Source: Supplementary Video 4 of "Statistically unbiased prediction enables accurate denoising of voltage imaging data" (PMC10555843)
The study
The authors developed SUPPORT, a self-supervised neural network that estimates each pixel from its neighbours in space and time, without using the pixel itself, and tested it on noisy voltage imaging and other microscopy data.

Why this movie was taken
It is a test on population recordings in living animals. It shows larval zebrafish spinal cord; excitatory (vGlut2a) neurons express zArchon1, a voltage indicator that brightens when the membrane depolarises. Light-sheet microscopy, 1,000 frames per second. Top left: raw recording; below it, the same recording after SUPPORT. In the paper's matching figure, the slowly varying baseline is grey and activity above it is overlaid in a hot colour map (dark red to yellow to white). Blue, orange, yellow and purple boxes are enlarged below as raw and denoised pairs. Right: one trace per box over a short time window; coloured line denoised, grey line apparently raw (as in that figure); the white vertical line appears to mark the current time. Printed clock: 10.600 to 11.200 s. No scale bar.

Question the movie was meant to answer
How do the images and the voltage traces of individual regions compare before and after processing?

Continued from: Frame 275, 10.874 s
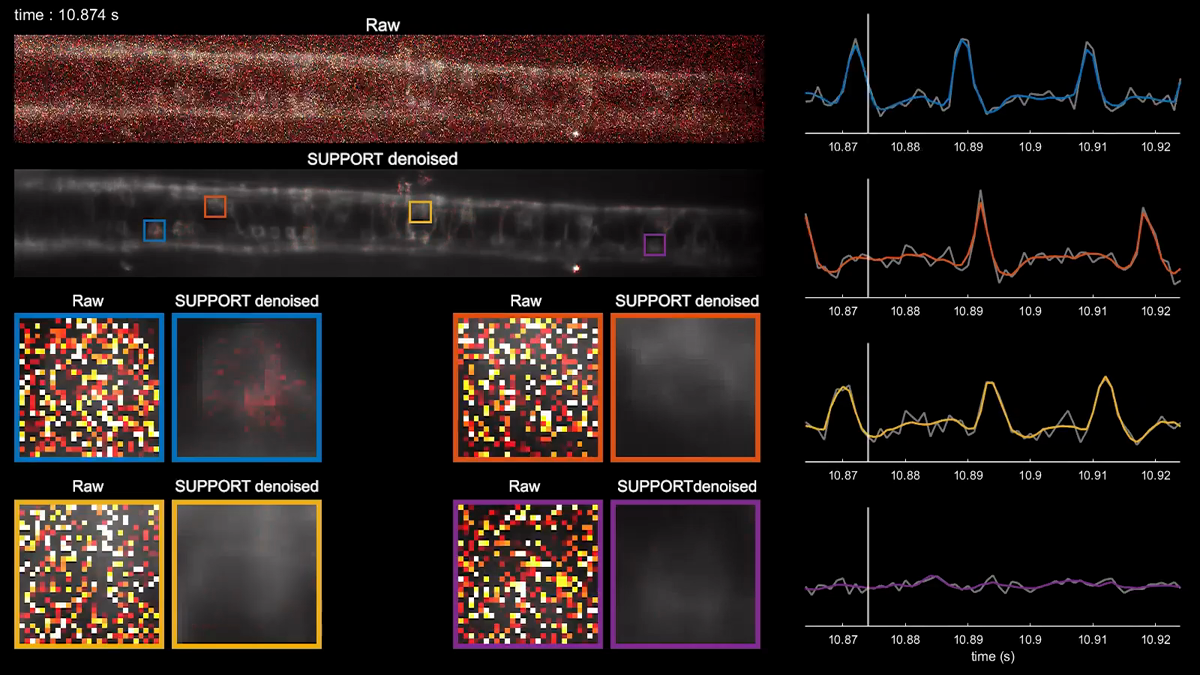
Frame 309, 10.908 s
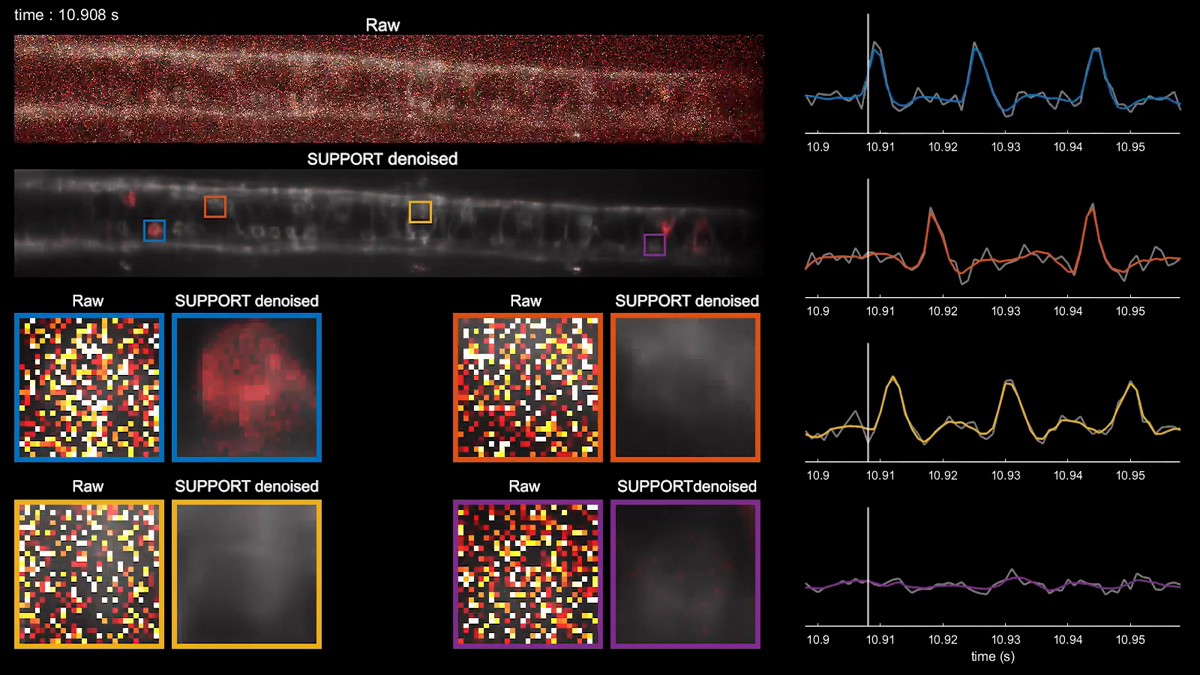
The excitatory network fires a broad volley and then falls nearly silent. Between about 10.884 and 10.893 s some 13 of the 22 followed neurons fire. At 10.888 s they are spread from headward of blue to tailward of purple, including a very strong spike between yellow and purple. Blue peaks at 10.889 s, orange at 10.892 s across its whole soma, and yellow at 10.893 s. Most are dark by 10.896 s, and almost nothing is active at 10.900 s. So many cells within 9 ms suggest a shared drive, though mutual excitation could also spread the activity.

Yellow's signal is patchy at 10.892 s but fills the soma at 10.894 s and has nearly gone by 10.896 s, as expected of one neuron's rise and fall. Some of the early patch lies where its opposite neighbour's processes pass, and that neighbour is lit then.

Purple shows a faint patch at 10.884 s with no bright neighbour, supporting a real depolarisation. At 10.908 s its signal is less certain, because the adjoining neuron is strongly active and reaches the box's corner. Blue is then on its upstroke.

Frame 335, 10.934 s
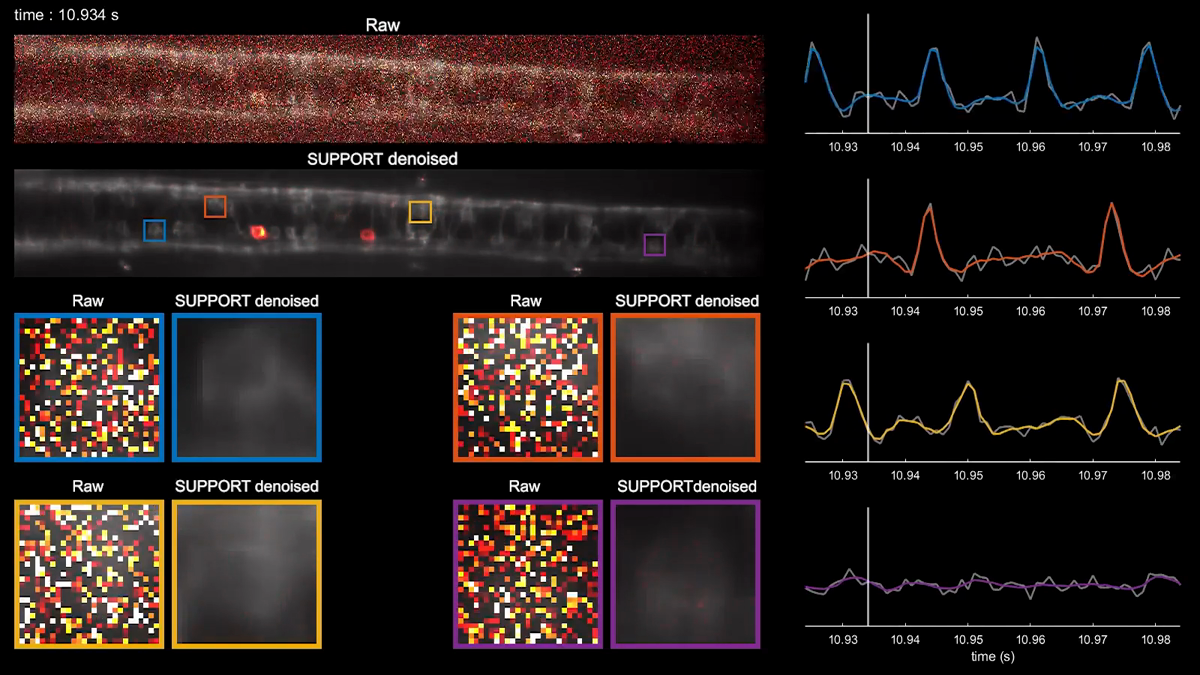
The excitatory network fires another volley and then thins out. Blue peaks at 10.909 s. At 10.912 to 10.914 s yellow depolarises with the neuron across from it, a strongly active one just tailward of it and cells on both sides of the cord, while the processes between them light up. Orange is silent until 10.918 s, keeping a slower interval of 26 ms.

Blue's soma is only partly lit on its upstroke at 10.924 s, with its next peak at 10.925 s. Yellow then fires at 10.930 s as a compact, soma-sized patch with few other cells lit. One cell explains that spike, and it can fire without the neighbours that joined it at 10.912 s.

A neuron well tailward of blue, several cell bodies away along the same side, is active at 10.912 s and again at 10.934 s, when all four boxed regions are at rest.

Blue has led yellow in its last three firings, by 3 to 6 ms, but the order was reversed near 10.870 s, so this is not a fixed sequence.

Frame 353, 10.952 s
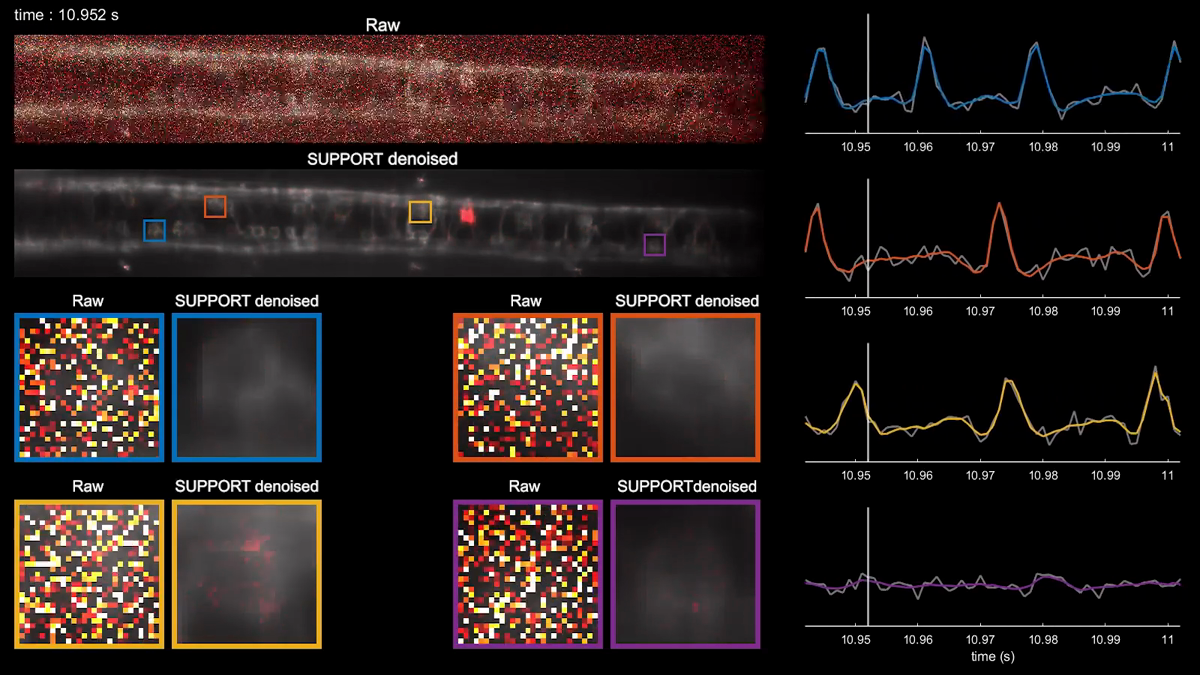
The excitatory network passes from near silence through joint firing back to sparse activity. Few cells are lit at 10.936 s, but about 14 of the 22 followed neurons fire between 10.938 and 10.948 s. At 10.944 s blue and orange spike together, each across its whole soma, along with several cells farther tailward. Orange is dark by 10.946 s while blue is still repolarising, so orange's spike probably ends sooner.

Blue and orange alone could coincide by chance, since their intervals are about 20 and 26 ms. The volley as a whole is harder to explain without shared input or mutual excitation, because it spans most of the imaged cord. If the two bright bands are left and right, it also includes both sides, which does not fit simple left-right alternation; if they are dorsal and ventral, no alternation would be expected.

Yellow is rising at 10.948 s as a small group between it and orange fires. By 10.952 s it is fading, and a neuron just tailward is strongly active. Purple shows only faint specks, too weak to call a depolarisation.

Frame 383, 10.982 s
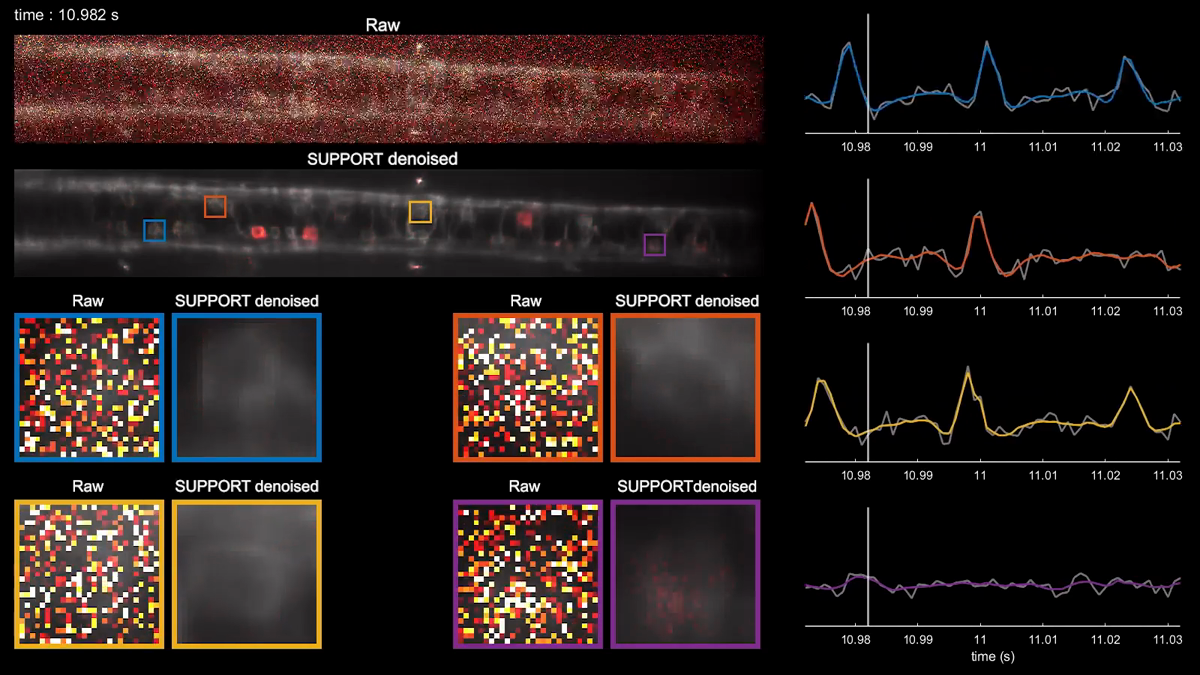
The excitatory network again alternates near silence with volleys whose members fire a few milliseconds apart. Almost nothing is active at 10.956 s. Blue's whole soma fires at 10.962 s with the neuron just tailward of it and others between yellow and purple. Orange is fully depolarised at 10.972 s while yellow is at rest and the neuron across from yellow fires. At 10.976 s yellow is lit and orange dark, so these are separate brief spikes. Yellow's patch is compact, as expected of one cell.

A further volley of about eleven followed neurons runs from 10.977 to 10.983 s. Blue and its tailward neighbour fire within about 1 ms of each other near 10.979 s, as they did at 10.962 s. The two neighbours therefore share their timing here, although the boxed cells farther apart do not. By 10.982 s blue has repolarised, and a few neurons between it and yellow are active.

Purple's faint patch near 10.981 s matches a small trace rise, probably a weak depolarisation.

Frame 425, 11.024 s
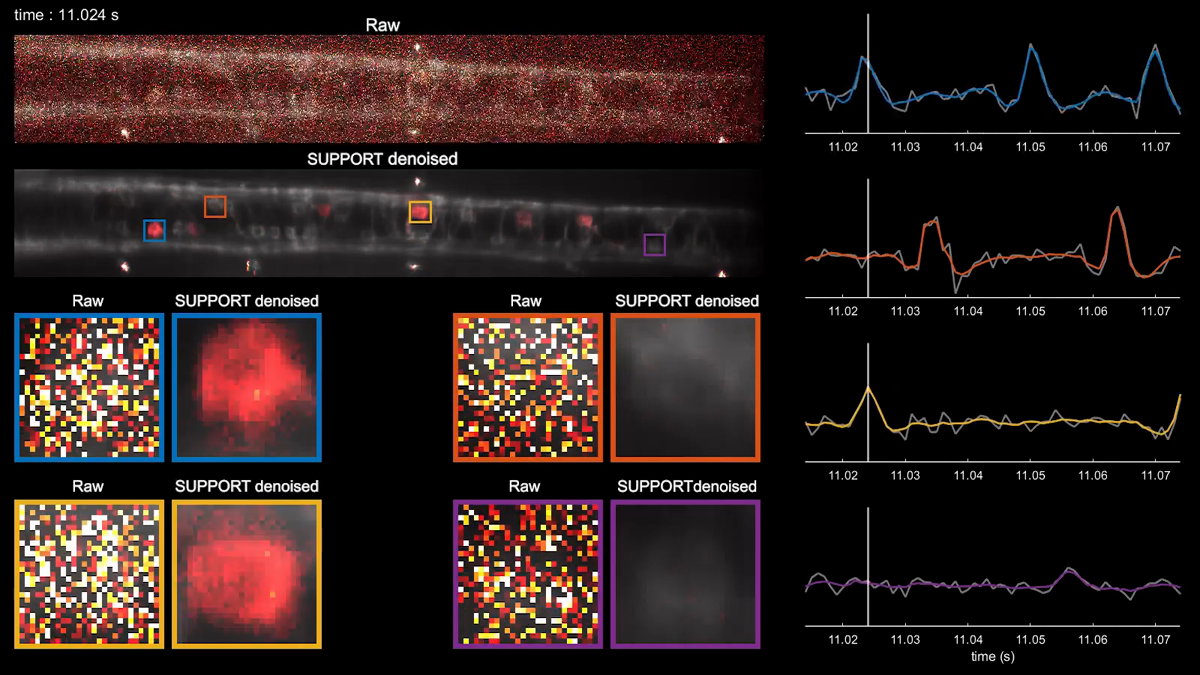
The excitatory network fires loosely, falls almost silent, then fires jointly. A neuron just tailward of yellow spikes strongly at 10.988 s. About ten followed neurons fire between 10.994 and 11.003 s, with yellow, orange and blue peaking between 10.998 and 11.001 s and dark by 11.004 s. Almost nothing is active at 11.010 and 11.016 s. At 11.024 s blue and yellow are depolarised across their whole somata, with a few cells between and tailward of them, while orange and purple stay at rest. Common input may end the lull, recruiting only cells near threshold, or cells that fired together may simply recover together.

Spots at the cord's margins stay bright for over 10 ms and creep along the cord as they do, which spiking somata would not. Across the movie so far they recur at evenly spaced places on both margins. They are probably blood cells or other particles in vessels beside the cord, not neurons.

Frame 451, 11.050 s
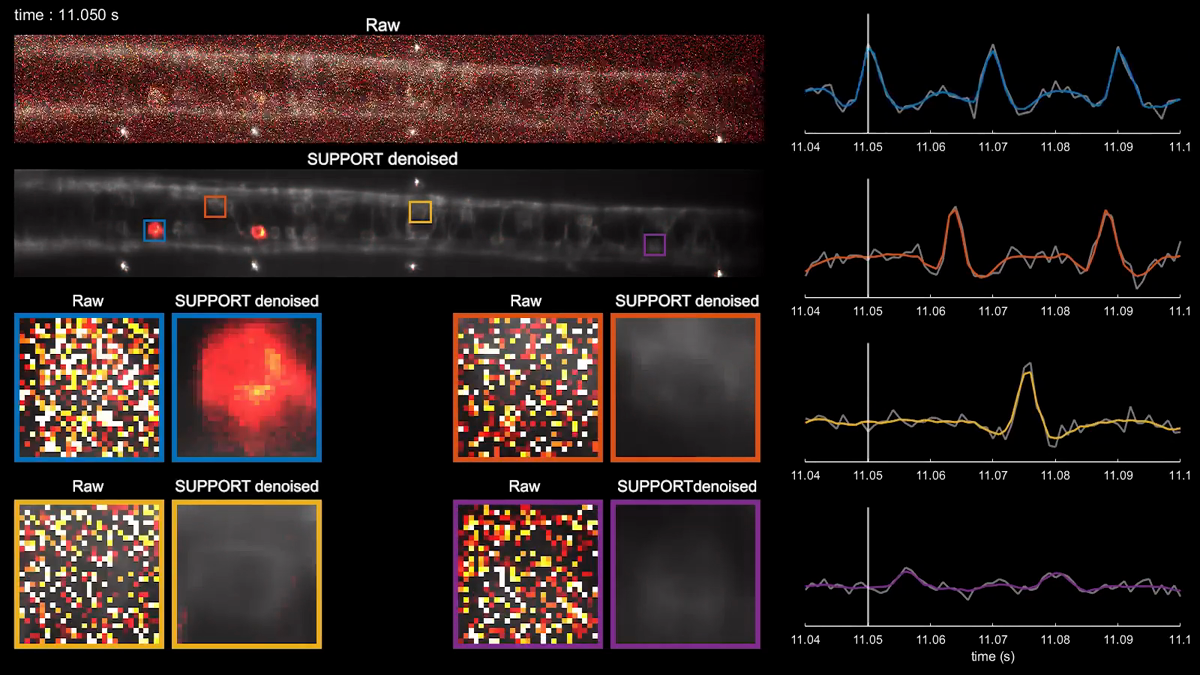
The excitatory network extends the joint event into a volley, then drops back to scattered firing. Blue and yellow are repolarised by 11.028 s, when several other neurons fire: one well tailward of blue, its immediate tailward neighbour, one on the opposite side, the neuron across from yellow and one just tailward of yellow. Counting blue and yellow, about eleven followed neurons fire within 8 ms. Few cells are active at 11.032 s. Orange fires at 11.034 s in a second, smaller volley, and its soma is still faintly lit at 11.036 s.

At 11.050 s blue's whole soma is at its spike peak, and the neuron well tailward of it fires too. That neuron was active about 4 ms after blue's previous peak, so blue does not drive it at a fixed delay; with only two spikes each, chance alone could explain the match.

Yellow remains at baseline, already 26 ms after its last spike, with no visible depolarisation below threshold. Its input was probably absent, too weak to detect or cancelled by unlabelled inhibitory neurons.

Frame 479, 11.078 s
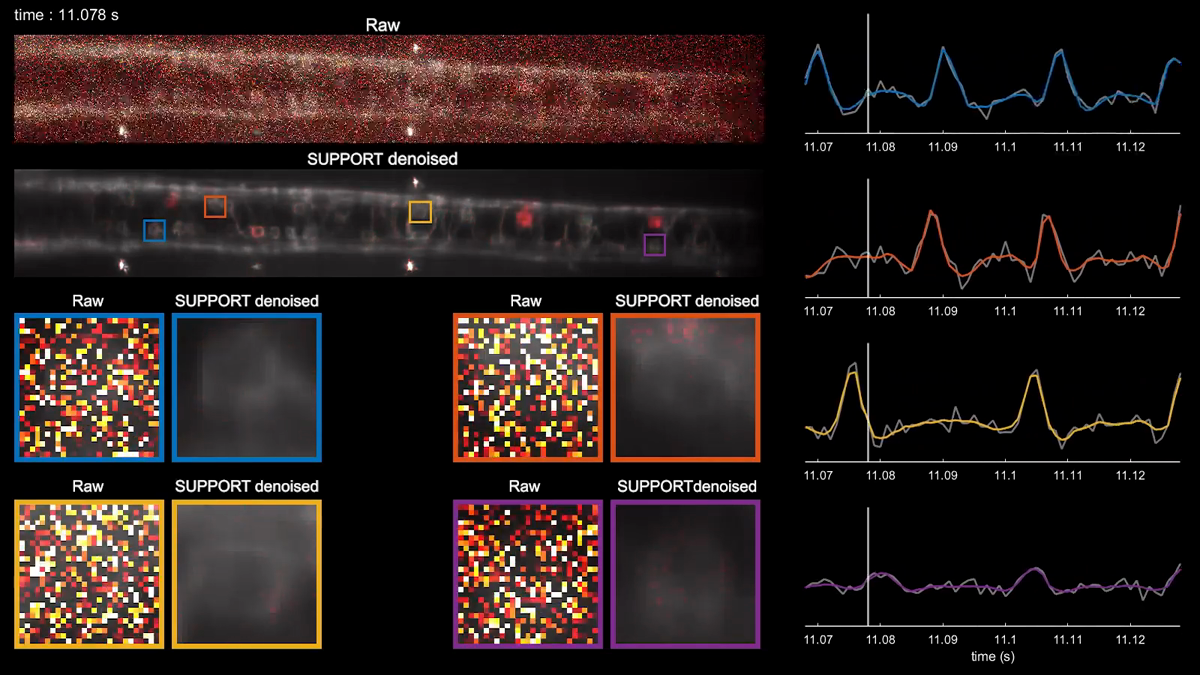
The excitatory network passes from another short lull into a broad volley that brings yellow back. About eight followed neurons fire between 11.050 and 11.056 s; purple depolarises across a soma-sized patch at 11.056 s while yellow stays at rest, so input probably still reaches the cord. Few cells are active at 11.060 s. Orange's whole soma fires at 11.064 s beside a few neighbours, and blue peaks at 11.070 s.

The neuron across from yellow fires at 11.072 s. At 11.074 s it and yellow are strongly depolarised together, with its processes lit round yellow, while neurons just tailward of blue and tailward of yellow fire as well. Yellow peaks near 11.075 s, ending a gap of about 51 ms, roughly twice its recent interval, and is repolarised by 11.078 s, when neurons farther tailward, including one adjoining purple, are active.

The order from orange to yellow to the tailward cells resembles the swimming wave known from other work. It is rough, however: blue, though headward of orange, fires after it, and the core of the volley at 11.074 s spans much of the cord almost at once.

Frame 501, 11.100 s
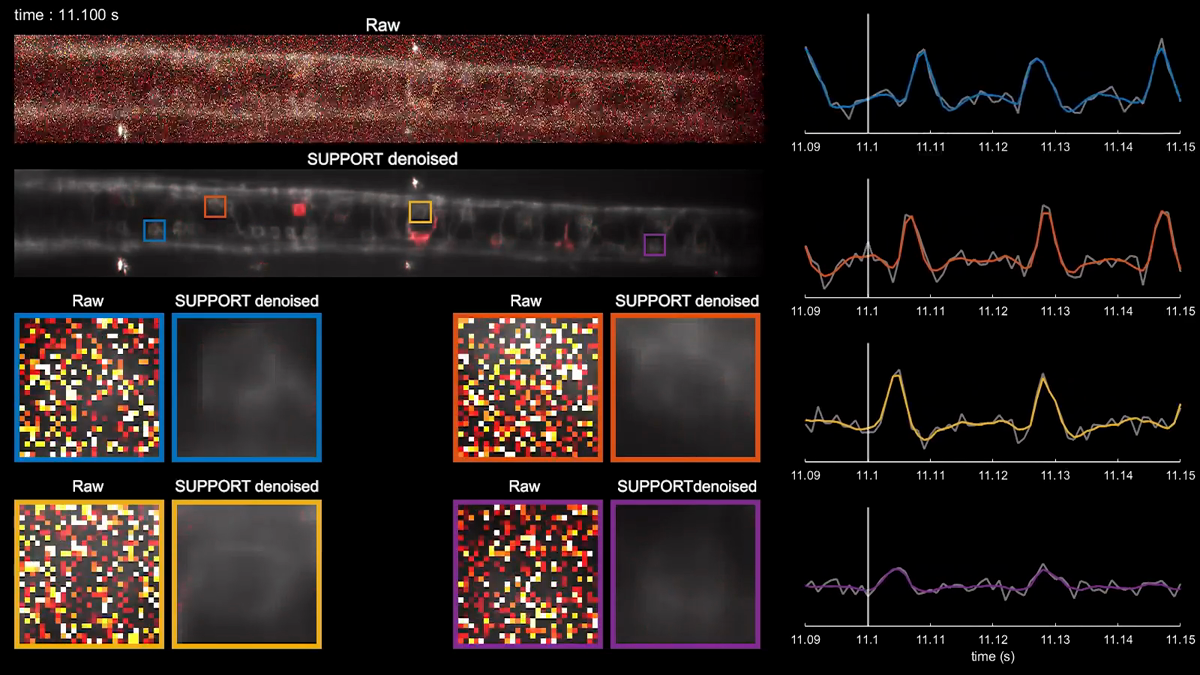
The excitatory network drops to near silence at 11.084 s, then fires in a volley that again leaves yellow out. Purple depolarises across a soma-sized patch at 11.080 s, as a neuron headward of it on the opposite side fires strongly, and is fading by 11.082 s. Orange depolarises across its whole soma at 11.088 s; blue peaks at 11.090 s and is repolarising at 11.092 s, while the neuron just tailward of it fires strongly.

The orange-to-blue delay shrinks from about 6 to 2 ms, which two cells with similar intervals can do by chance. Blue and its tailward neighbour are more consistent: the neighbour has fired within about 5 ms of each of blue's last three spikes, each time just after it. Blue exciting it, or an input reaching both, would fit.

At 11.100 s the neuron across from yellow is active, with yellow still at rest. It led yellow by 2 to 3 ms in the last cycle but followed it in others, so it probably does not drive yellow at a fixed delay.

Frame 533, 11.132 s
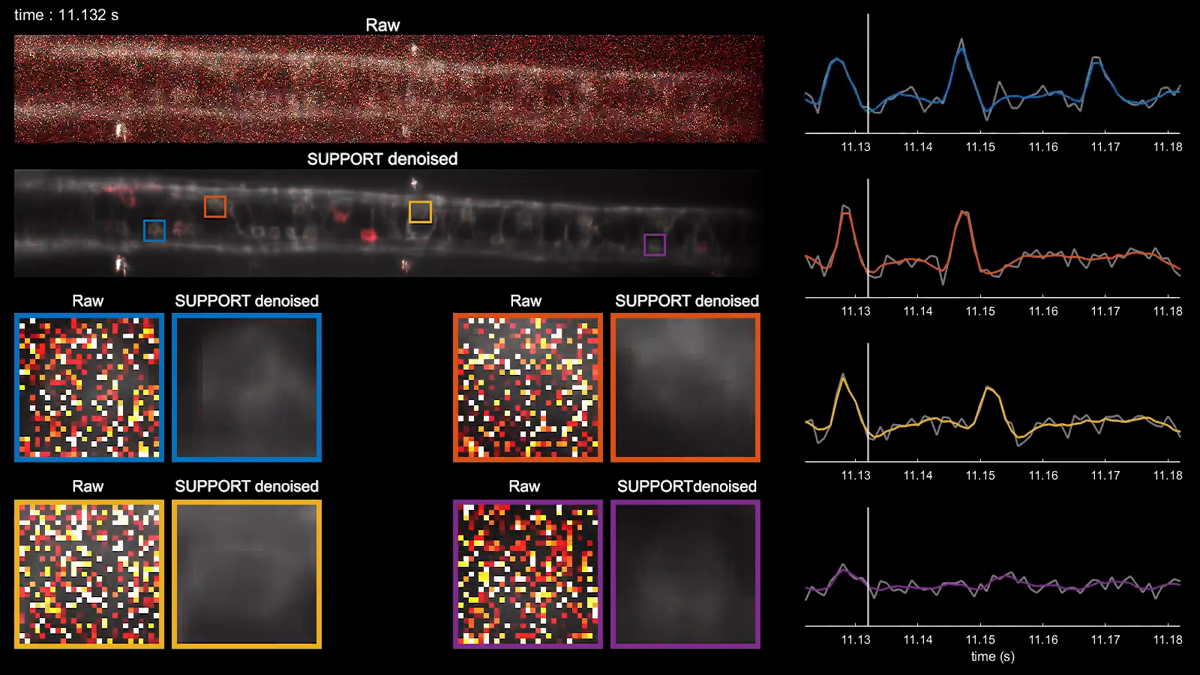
The excitatory network fires a broad, loosely timed volley and then a smaller one in which all four boxed cells align. At 11.104 s yellow's whole soma spikes while purple depolarises across a soma-sized patch and blue and orange rest; orange follows at 11.107 s and blue at 11.109 s. Many unboxed neurons fire with them, so about 17 of the 22 followed neurons are active between 11.098 and 11.111 s. Single neurons tailward of yellow then fire, and almost nothing is active at 11.120 s.

At 11.128 s blue, orange and yellow are lit across their somata and purple more weakly, all within about 1 to 2 ms by trace; at 11.132 s they are at baseline while other cells fire. Only about four unboxed neurons join this event. The four-way match is therefore tighter but the population volley smaller, and it may be partly chance. A shared input recruiting cells that recovered together is also possible.

This joint peak shows neither a tailward order nor, if the bands mark left and right, simple alternation.

